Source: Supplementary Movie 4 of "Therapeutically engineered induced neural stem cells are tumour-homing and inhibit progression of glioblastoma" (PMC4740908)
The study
The authors convert mouse embryonic fibroblasts directly into induced neural stem cells (iNSCs) with Brn2, Sox2 and FoxG1, engineer them with lentiviral vectors, and test them as drug carriers for glioblastoma, a brain cancer.

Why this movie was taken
It is part of the cell-culture tests of iNSC movement, here with patient-derived human GBM8 glioblastoma cells. The iNSCs carry a GFP-firefly luciferase fusion (green). They were seeded 500 µm from the GBM8 cells; in the general assay, the two populations are plated in adjacent chambers of an insert, which is removed before imaging. The GBM8 cells carry mCherry, but only green signal is evident in the first and last frames, and no label shows where the GBM8 cells lie. Single panel, live fluorescence imaging, 73 frames. The methods give one image every 10 min for 36 h at ×20; the interval between the frames of this file is not stated. No clock or scale bar is visible.

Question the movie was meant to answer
How do the green iNSCs behave over time when patient-derived tumour cells are cultured nearby?

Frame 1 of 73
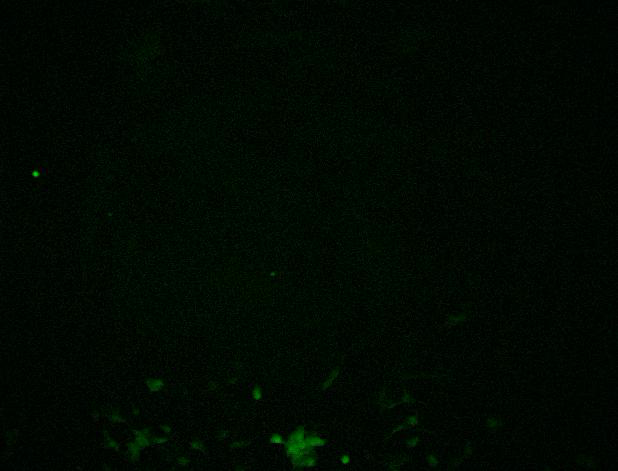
The iNSCs here are fibroblasts that Brn2, Sox2 and FoxG1 have pushed into a neural stem cell state, and they now carry GFP fused to firefly luciferase, so GFP marks their cell bodies and thicker processes. Neural stem cells crawl by extending an actin-driven leading process, gripping the substrate through adhesions and pulling the rear forward. In other work, gliomas attract them with secreted factors such as CXCL12, sensed through CXCR4, and this homing is what would make them useful drug carriers. The experiment asks whether iNSCs leave their seeding zone and advance when GBM8 cells are plated 500 µm away.

At the start, the iNSCs are still largely confined to that zone: they form a loose band with a ragged front, facing ground almost empty of GFP-bearing cells. Several are already attached and polarised; one at the front is spindle-shaped and points into the gap, while others are compact or gathered in a bright cluster. Brightness differs widely between cells, probably reflecting uneven reporter expression and cell thickness. The GBM8 cells cannot be seen, so I presume they lie across the gap. Without a tumour-free control in this panel, advance alone could also be random spreading into open space.

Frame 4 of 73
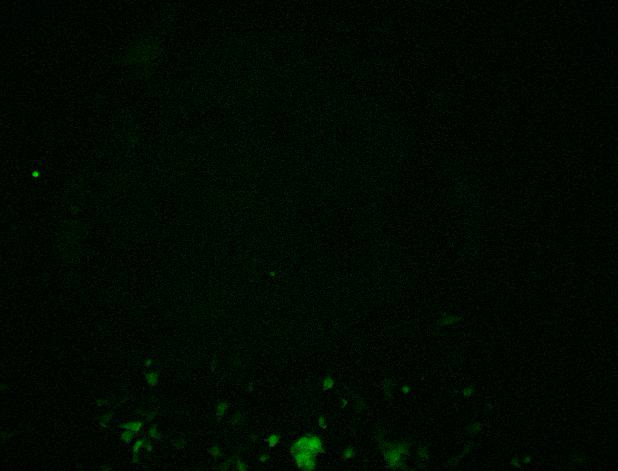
The iNSCs are actively crawling, but they are exploring locally and have not yet advanced as a front. One cell near the edge put out a side process, stretched into a spindle, then became compact again slightly farther back toward the seeding zone. This fits a protrude, grip and retract cycle, with actin probably driving the protrusion and myosin the retraction. The spindle-shaped cell noted earlier shortened and rounded, so its direction was not stable. It may be repolarising; rounding before division is possible, but no division is visible.

A cell on the other flank moved slightly into the gap and elongated, with a small bright body now just ahead of it, either a protrusion tip or a neighbour. Farther back, a second bright cluster formed beside the original one, probably by cells crawling together or into view. With moves both toward and away from the gap, these frames show motility without clear attraction to GBM8 cells.

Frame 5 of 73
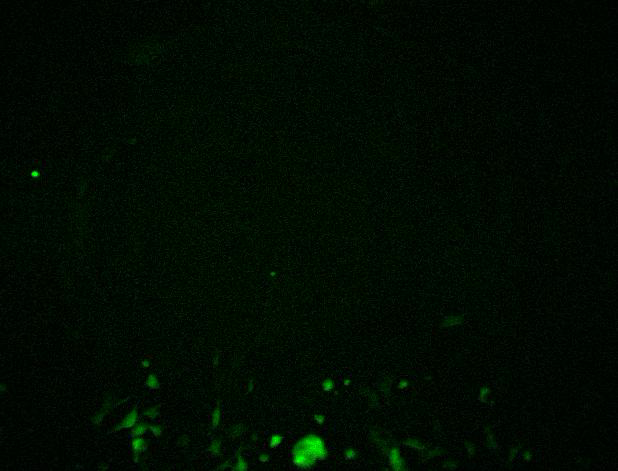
The iNSCs are still reshaping faster than they travel. Behind the front, one compact cell stretched into a spindle with a thin process pointing into the gap, but its body slipped slightly back rather than forward. It has polarised, probably by assembling actin at one end, without yet gaining ground. A small body near the front seems to have moved toward the gap, while the angular cell beside it rounded up nearly in place. That could be weakened adhesion before turning or early mitosis; no division is visible.

The second cluster has loosened into separate, mostly elongated cells, so it was a passing crowd rather than a stable aggregate. The original cluster stayed compact and in place, perhaps like a neurosphere, in which cadherin contacts hold cells together.

The spindle-shaped outlier on the gap side barely moved, and the front as a whole has not advanced. One process facing the gap is not evidence of attraction to GBM8 cells.

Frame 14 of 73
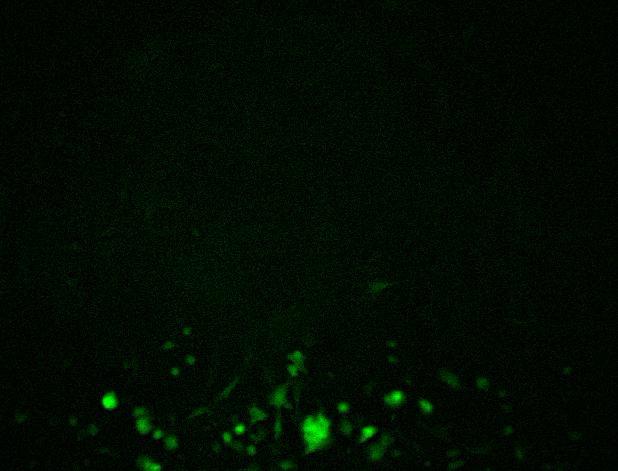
The iNSCs are now gaining some ground: the front has crept modestly into the gap, and more GFP-bearing cells fill the zone behind it, most likely by crawling in, although division could contribute. The lead cell shows the most persistent migration. It first edged into the gap, then travelled mainly sideways along the front, changing from a spindle to a wedge with its broad side leading and a thin tail behind. That shape fits actin-driven spreading at one end and slower release of rear adhesions. Such a largely sideways path suggests persistent crawling more than steering up a gradient from GBM8 cells, wherever those lie.

Behind it, small groups meet and part repeatedly, and many cells are compact while a few stretch into spindles, so protrusion and retraction remain unsynchronised. The large cluster, previously stationary, elongated, then became ragged and shifted forward late in the interval, so it is a deformable, motile group, perhaps held by weak cell contacts.

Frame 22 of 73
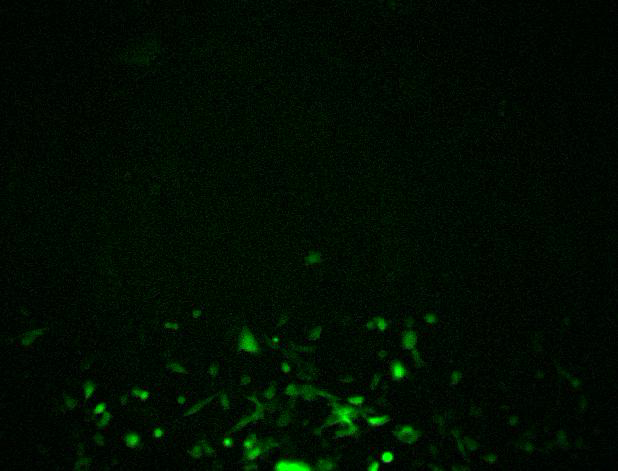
The iNSCs are now dispersing: the large cluster has opened out, the front has moved one to two cell lengths farther into the gap, and the zone behind it has filled, with roughly half as many GFP-bearing bodies again as at the start of the interval. The cluster first shifted forward, then lost its compact mass and loosened into branched, elongated cells separated by dark spaces, so it supplies part of that increase. This supports the earlier idea of weak contacts, with traction on the substrate now probably exceeding cohesion between cells. Spreading also thins the cells, which would lower their GFP brightness.

Ahead of it, another cell, or a tight group, extended several arms, then settled on one broad front with a trailing tail and moved diagonally forward, ending as a tailless wedge. One protrusion probably won the competition for actin assembly before the rear released.

The lead cell kept travelling sideways and even slipped back, then turned and moved into the gap, becoming compact. That late turn qualifies my earlier reading of persistent sideways crawling, but one cell's turn cannot separate attraction to GBM8 cells from spreading into open space.

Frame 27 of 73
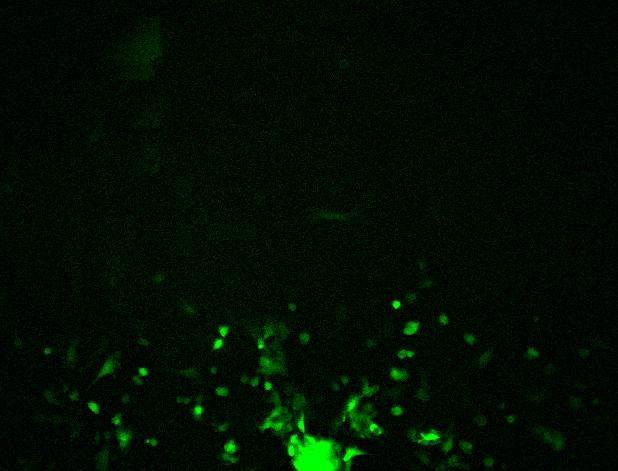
The iNSCs keep spreading into the gap, and one has probably divided. The lead cell continued its late turn into the gap, moving steadily forward with a short tail. It then stalled and stretched parallel to the front, so its polarity changed again instead of staying locked toward the presumed GBM8 side.

The large wedge-shaped cell behind it drew out a long tail, forked, then shortened into a bright oval; two similar compact bodies now lie side by side there. This sequence fits mitotic rounding and separation of daughters, although two overlapping cells pulling apart would look similar. If it was division, proliferation also helps fill the zone.

From the rear, a very bright mass has pushed progressively into view, with angular cells at its margin. It is probably a thick, cohesive aggregate advancing as a group while edge cells start to crawl off. The front has gained a little more ground, mainly through scattered single cells, consistent with spreading but not proof of tumour attraction.

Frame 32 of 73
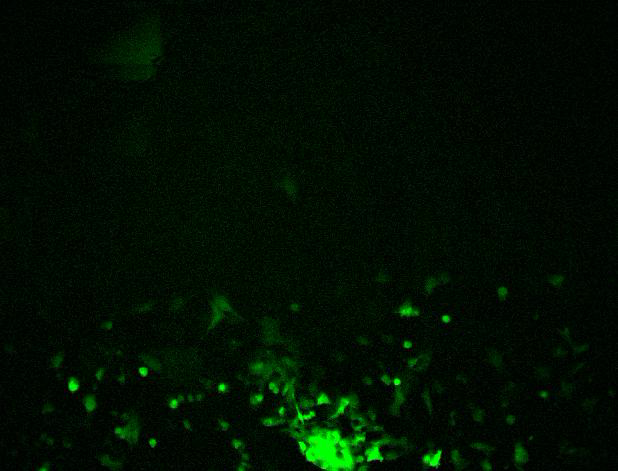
The iNSCs are leaving the large aggregate. It was a nearly solid mass, but it now has a ragged margin with distinct angular and elongated cells fanning out, several linked by thin processes, while the core stays in place. As in the earlier cluster, edge cells probably gain traction on the substrate that outcompetes their cell-cell adhesion. This makes the aggregate a source of migrants behind the front.

The lead cell shortened from its sideways stretch into a compact shape, then repolarised and moved diagonally deeper into the gap. Its stall was therefore a pause for reorientation, not a loss of motility. Behind it on one flank, two compact cells came close together and a broad wedge replaced them, then spread into several arms. That could be one cell flattening or two overlapping.

On the other flank a few cells have edged forward, but most of the front has barely advanced. Crowding at the rear could drive this outward spread as well as any GBM8 signal.

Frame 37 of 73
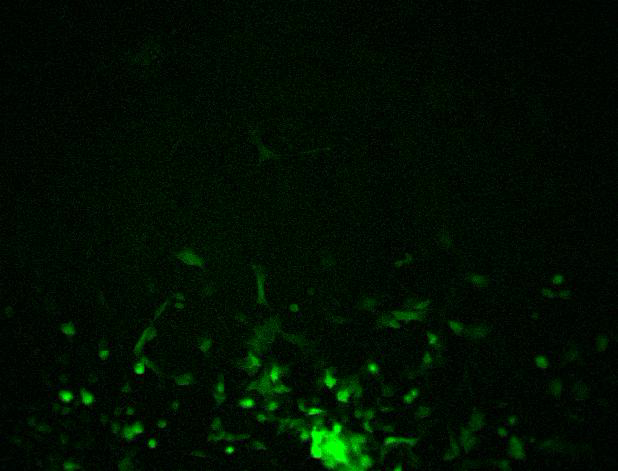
The iNSCs are separating and pushing individually into the gap. The broad, many-armed wedge behind the lead cell moved forward and resolved into two bodies, one compact with short arms and one a thin spindle, which then drew apart. One headed diagonally into the gap, while the other turned to point straight into it. This favours two overlapping cells over one flattening cell, my alternatives in the last note. They may be sisters from the earlier probable division, which would make this separation of daughters after a brief contact.

The lead cell advanced slowly, then put out opposing side arms, and now holds a long thin process along the front plus a shorter one toward the gap. Its competing protrusions suggest it is sampling directions, probably without a strongly dominant cue.

The aggregate's bright core has shrunk as cells around it loosened, although overall brightness also varies. Several cells behind the front are now elongated, some parallel to it, so migration is active but not uniformly aimed toward the presumed GBM8 side.

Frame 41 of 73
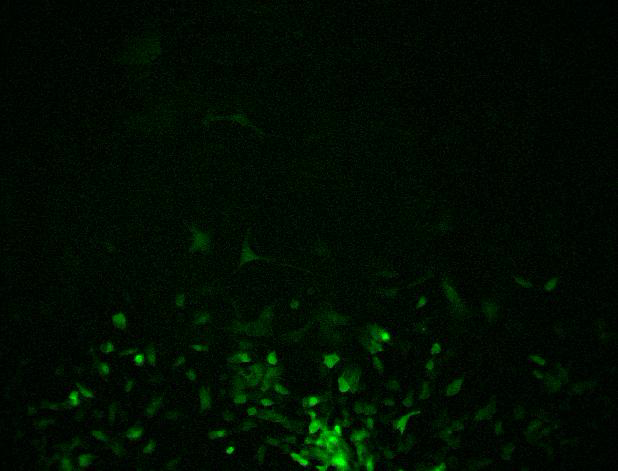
The iNSCs are still pushing outward cell by cell, steering by repeatedly rebuilding their protrusions. The lead cell gave up its long process along the front, narrowed into a diagonal spindle and moved a little deeper into the gap, then stretched sideways with thin arms at both ends. One direction won briefly before its polarity was contested again.

Of the two bodies that had drawn apart, one advanced slowly, passing from spindle to star shape. The other swung from pointing into the gap to lying across it, gained ground, then reversed sideways and now trails a long thin tail, probably a rear adhesion that has not yet released. Their paths carry them forward overall, but with turns that suggest at most weak guidance.

At the rear, the aggregate's core has broken into a more open meshwork of angular cells, continuing its dispersal, while many neighbours have become elongated. Most of the dense front has advanced only modestly, so open space and crowding remain as plausible as attraction to GBM8 cells.

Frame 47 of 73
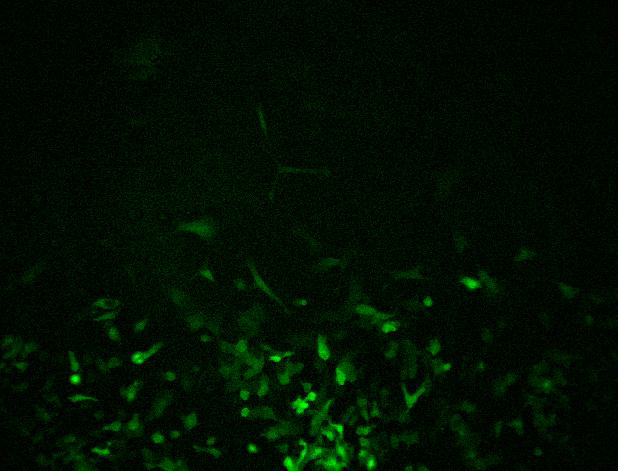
The leading iNSC has divided far out in the gap, though its path also shows how easily an iNSC abandons a heading. It first pulled its body toward one end and drew out a long tail, then shortened to a compact, brighter wedge. It next reversed along roughly the line its tail had occupied, became two-lobed with a narrow waist and resolved into two thin bodies: a spindle pointing into the gap and a branched cell lying across it. The two share the compact cell's total GFP almost evenly, as expected when cytokinesis splits one cytoplasm between daughters and less likely if a second cell had merely been hidden by overlap. A faint process may still join them.

Of the pair behind it, one iNSC changed from star to spindle to wedge while gaining little ground. The other slid sideways and back toward the dense front, so its earlier advance was not maintained. Neither supports strong guidance by GBM8 cells.

The aggregate's core keeps opening, with more dark gaps between its cells, and scattered cells on both flanks edge outward. The brief dimming on the way affected all cells, so it reflects imaging rather than GFP loss.

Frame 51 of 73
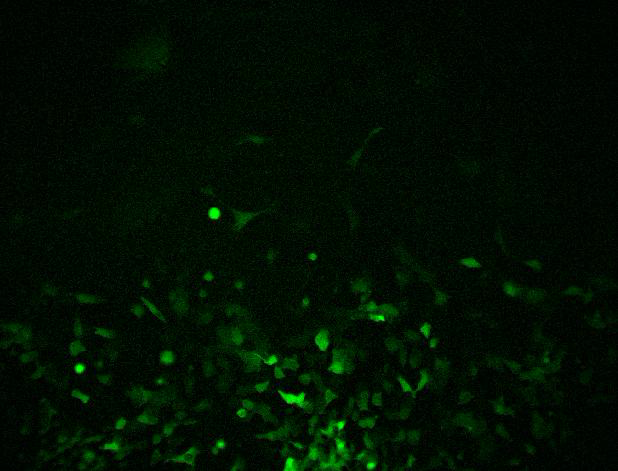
The iNSCs are switching between crawling and rounding, and the foremost pair has separated. The thin link between them is gone. One edged deeper into the gap and then apparently fell back, while the other moved sideways before stretching diagonally into the gap.

Behind them, the iNSC that had slid back toward the dense front reversed, shortened from a long spindle and moved steadily forward, ending as a triangular cell beside its wedge-shaped neighbour. Its retreat was therefore temporary.

That neighbour first turned on the spot, then between the last two frames became a bright sphere. It probably dismantled its adhesions and tightened its cortex for mitosis; the thicker shape concentrates GFP. No daughters are visible, so detachment or death remains possible. Another tailed cell farther back rounded earlier and has stayed round and undivided.

The broad front has barely advanced, so forward bursts and reversals still do not show attraction to GBM8 cells.

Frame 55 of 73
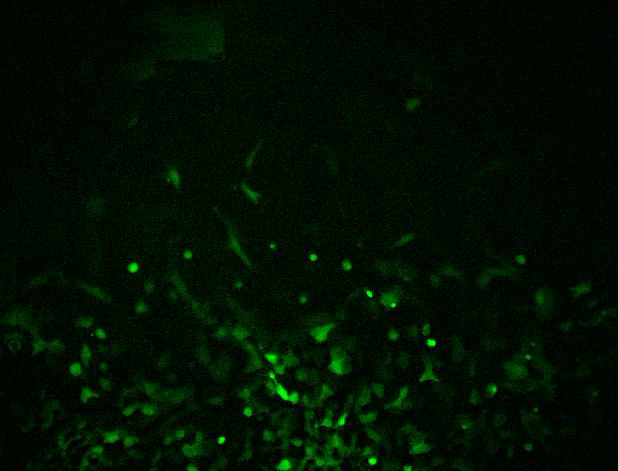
The rounded iNSC has very probably divided and its products are crawling again, so death or permanent detachment now looks unlikely. Its sphere was gone by the next frame: a dimmer, flatter cell lay on one side of where it had been, while on the other side the triangular neighbour first looked broader, then forked, and finally left an extra cell beside it. At the end the flatter cell and the extra one each carry about half the GFP that the sphere held, as daughters of one cytokinesis should. Furrowing itself was not seen, perhaps because it fell between frames and the neighbour hid one daughter. The flatter daughter re-adhered and moved steadily into the gap.

One of the foremost iNSCs moved diagonally deeper into the gap throughout, then pulled its long spindle into a compact body. This persistent run contrasts with its partner, which drifted back toward the group behind. The triangular cell also stretched rearward into a long spindle, perhaps as the cells repelled one another on contact.

Several iNSCs at the dense front are round, probably loosely attached or dividing, and the front itself has hardly advanced. A few persistent cells therefore account for the progress, without establishing attraction to GBM8 cells.

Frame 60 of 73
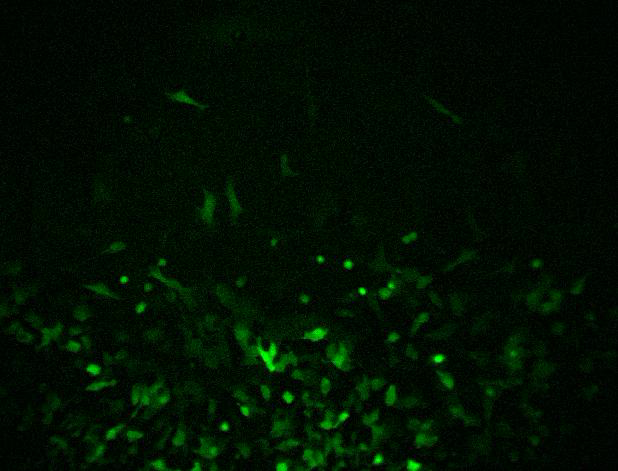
The iNSCs are proliferating as well as migrating. A sphere at the dense front became two touching spheres, then two bodies joined by a narrow bridge, which separated. This is the clearest division so far: mitotic rounding, furrowing by an actomyosin ring, then separation of daughters. One daughter has already elongated with a tail while the other is still round, so re-adhesion proceeds at different rates. It also supports mitosis for some of the other round cells, though several stayed round and undivided.

In the gap, one iNSC crawled forward in almost every frame, changing shape without losing its heading, and now lies about as deep as the foremost cell, which stretched from a compact body into a spindle but gained no ground. Two others met side by side, then parted and shortened, consistent with contact repulsion; a third advanced, then fell back. Such different behaviour in neighbouring cells, with the broad front still almost static, suggests intrinsic motility dominates any GBM8 cue.

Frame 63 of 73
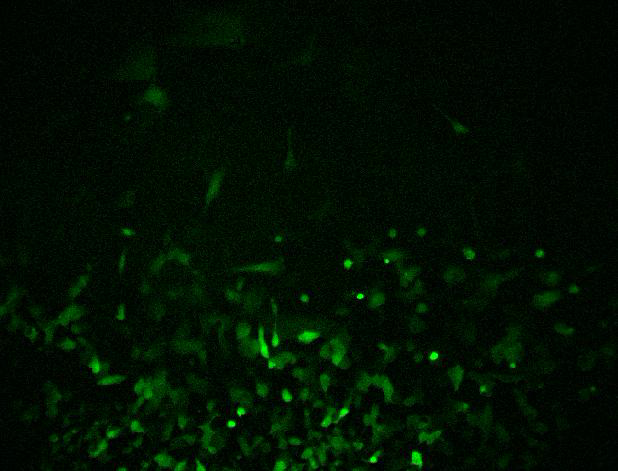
The iNSCs are separating again, with neighbours choosing opposite headings. Of the side-by-side pair, one dropped sharply back, stretched, and now lies across the gap beside the dense front, while the other spread several arms, then narrowed into a spindle and advanced. Their divergence strengthens contact repulsion as an explanation. A dim iNSC moved steadily forward and is now deeper than either brighter leader: one leader broadened with little net progress, and the other shortened and slipped back while keeping a thin process stretched toward the far side of the gap.

A two-lobed body at the front parted into two small round bodies that drifted apart, probably another division with daughters not yet spread.

Farther back, a bright forked mass resolved into at least two cells, so it was overlapping iNSCs rather than one branched cell. Both point thin processes into the gap, one with a swelling, perhaps exploring like a growth cone. Those processes fit guidance, but the retreats alongside them do not show attraction to GBM8 cells.

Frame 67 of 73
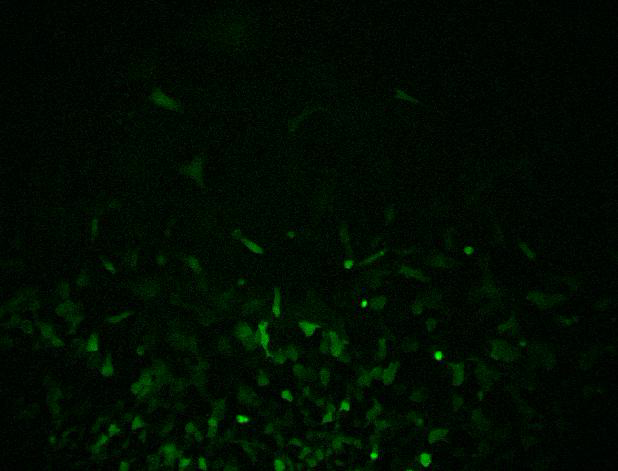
Several iNSCs are moving process first, body second. Behind the front, the cell whose process carried a swelling thickened along that process while its body moved forward, leaving a shorter spindle. Migrating neurons elsewhere use a similar two-step cycle, in which a swelling forms in the leading process and cytoskeletal motors then draw the centrosome and nucleus toward it (PMC7490296). This makes a locomotor leading process likelier than one used only for exploring. Its bright neighbour merely reshaped in place.

In the gap, two cells likewise followed thin forward processes; one of them was the leader that had slipped back with its process still stretched ahead, and it recovered that ground. The dim, deepest iNSC kept advancing and left the field on the far side. The cell lying across the gap broadened, then turned diagonally and recovered ground, while another leader only changed shape.

This is the most consistent forward movement so far, and would suit guidance by GBM8 cells. However, many front cells remain round and the dense front is nearly static, so spreading into open space explains it equally well.

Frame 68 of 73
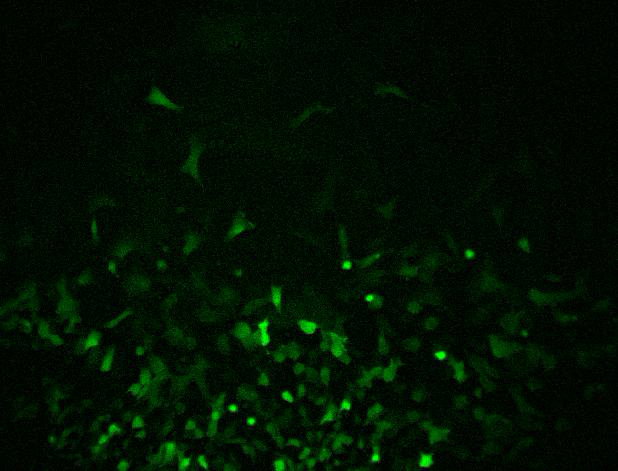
One iNSC at the edge of the gap has just completed a process-first step. It was a spindle with a swelling at its forward end; in a single frame its body moved up to about where the swelling had been and became a broad-fronted wedge. This supports the two-step cycle suggested last time. Behind it, one iNSC pulled in its long tail, another shortened behind a wider front, and a triangular neighbour compacted into an oval, so rear release and rounding are active too.

Deep in the dense zone, a bright two-lobed body resolved into two small, similar spheres lying apart. It was not a dividing cell: the two spheres were already separate before this interval, had come together briefly, and have now parted again. They are round, poorly spread cells jostling among their neighbours, perhaps loosely attached or dying, and they add no new cell.

Farther out, one leader stretched forward while another moved mostly sideways. The dense front hardly moved, so GBM8 attraction remains unproven. The general brightening probably reflects imaging rather than increased GFP.

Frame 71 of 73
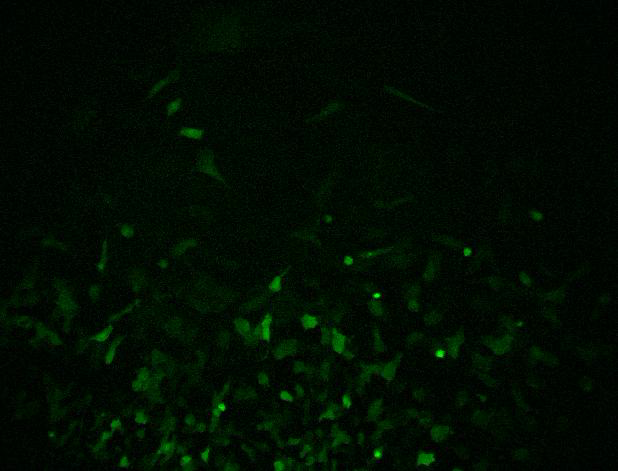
The iNSCs in the gap keep advancing individually, and one of the leaders has divided. The broad-fronted wedge at the edge of the gap made the clearest run: it rounded into a small bright body while moving forward, stretched into a spindle, then spread a broad front with a trailing tail, covering about four times its rounded diameter in three frames. It stayed one cell throughout, so here rounding was part of crawling rather than mitosis.

Farther out, one leader moved forward, became compact and then barely moved. Another shortened, then within one frame was replaced by a spindle and a compact cell lying close together. Together they hold the same total GFP as the leader did, and once they separate the split is nearly even, which favours division over a hidden neighbour, although rounding and furrowing were not caught.

Behind them, the iNSC that had shortened behind a wider front drew in and put out a new thin process toward the gap, as a second round of the two-step cycle would require. Of the two spheres deep in the dense zone, one now touches an elongated neighbour and the other has disappeared; neither has spread, so they may be loosely attached or dying. The dense front advanced little, leaving attraction to GBM8 cells unproven.

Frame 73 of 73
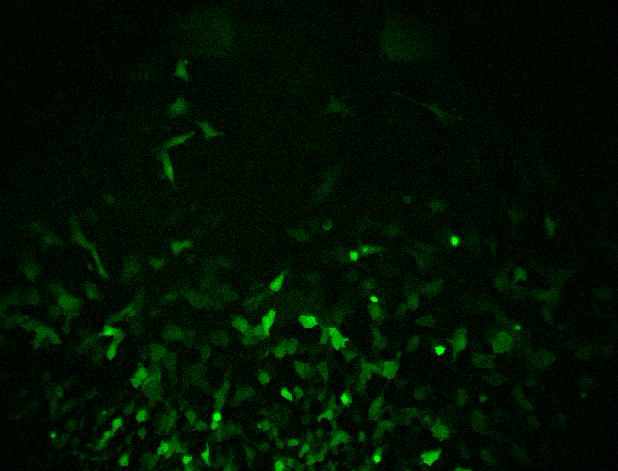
The iNSCs are still remodelling and crawling individually to the end, and one more cell has appeared in the gap, very probably by division. The broad-fronted cell that had made the clearest run first swung sideways. Then, between the last two frames, it and the compact cell ahead were replaced by two spindles meeting at an angle and a small, many-armed cell. The three bodies together hold no more GFP than the two before: one spindle matches the broad-fronted cell, while the other spindle and the many-armed cell each hold about half of the compact cell's signal. The compact cell therefore probably divided, although no furrow was caught.

Ahead of them, the foremost spindle shortened while edging forward. Across the gap, another drifted sideways and slightly back, drawing out a thin trailing process, probably a slowly releasing rear adhesion.

Several round cells near the dense front stayed round and undivided, so they are probably loosely attached or arrested rather than all mitotic. Across the movie, the iNSCs disperse, divide and colonise open space, with frequent reversals. Without visible GBM8 cells or a tumour-free control, attraction remains possible but unproven.

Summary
The iNSCs behave as loosely cohesive, motile and dividing cells: they extend protrusions, grip, pull their rear forward and often change heading. At frame 1 they are sparse and mostly confined to their seeding zone, about a fifth of the field's depth. By frame 22 a cluster is opening out and the dense zone reaches about a third of the depth; from frames 27 to 47 a larger aggregate enters and disperses, feeding migrants into the population. By frame 73 the dense zone reaches about half the depth. It thus advances throughout, even though each short interval looks nearly static. Individual cells lead: the lead cell divides far out in the gap around frames 44–47, one dim iNSC crosses the field and leaves it around frame 65, and by frame 73 several are near the far side. Visible GFP-bearing bodies increase roughly fourfold or more, through entry from behind, crawling and repeated division. No clock is visible; if the file spans the stated 36 h, frames would be 30 min apart, so frame 47 would be at 23 h.

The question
The iNSCs leave their zone, spread as scattered cells and advance substantially toward the open side: compare frames 1, 22, 47, 63 and 73. The movie answers this descriptive question clearly, but whether GBM8 cells attract them only partly. Net movement into the gap fits homing, and process-first advances around frames 63–68 suit it. However, leaders also travel sideways, turn and retreat (frames 14, 41–51, 63); up to its division the lead cell had moved about as far sideways as forward. Crowding, division or random movement into open space could produce the same net advance. GBM8 cells are not visible, so no approach or contact can be judged. In companion Supplementary Movie 1, labelled tumour cells are visible facing the iNSCs, which also advance toward them, and the tracks in Movies 2 and 3 mostly share one heading, but none of these shows a tumour-free control. That control, a visible mCherry channel and directional tracking would be needed.

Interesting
1. Process-first movement. Around frames 63–68, some iNSCs form a swelling in a thin leading process, and the body then moves up to it. Migrating neurons do this as the centrosome, then the nucleus, moves forward (PMC7490296), so a neuronal-type, two-step migration may have replaced fibroblast crawling. Moderate to low confidence. Test: label nuclei and centrosomes, image faster, and inhibit myosin II or dynein.

2. Separation after contact. Aggregates loosen (frames 14–47) and paired iNSCs part, sometimes in opposite directions (frames 60–63). Contact repulsion and weak adhesion could drive dispersal without a tumour cue; in neural stem cells made from human iPS cells, blocking EphB signalling removed self-repulsion and shortened net migration (PMC10487333). Moderate confidence in separation, low in the mechanism. Test: compare headings after collisions with those of isolated cells, vary density, and block N-cadherin or EphB.

3. Division among the migrants. One division passes through rounding, a narrow bridge and separation (frames 55–58). At least three more cells out in the gap were replaced by two bodies that each hold about half the parent's GFP (frames 44–47, 51–55, 69–73), and a fourth probably did so between frames 72 and 73. The leaders therefore multiply while far from the seeding zone, which would matter for a drug carrier, whereas several round cells near the dense front never divide. High confidence that division occurs, low in its share of the advance. Test: track a nuclear cell-cycle reporter with and without a division blocker, adding a death dye for the round cells.

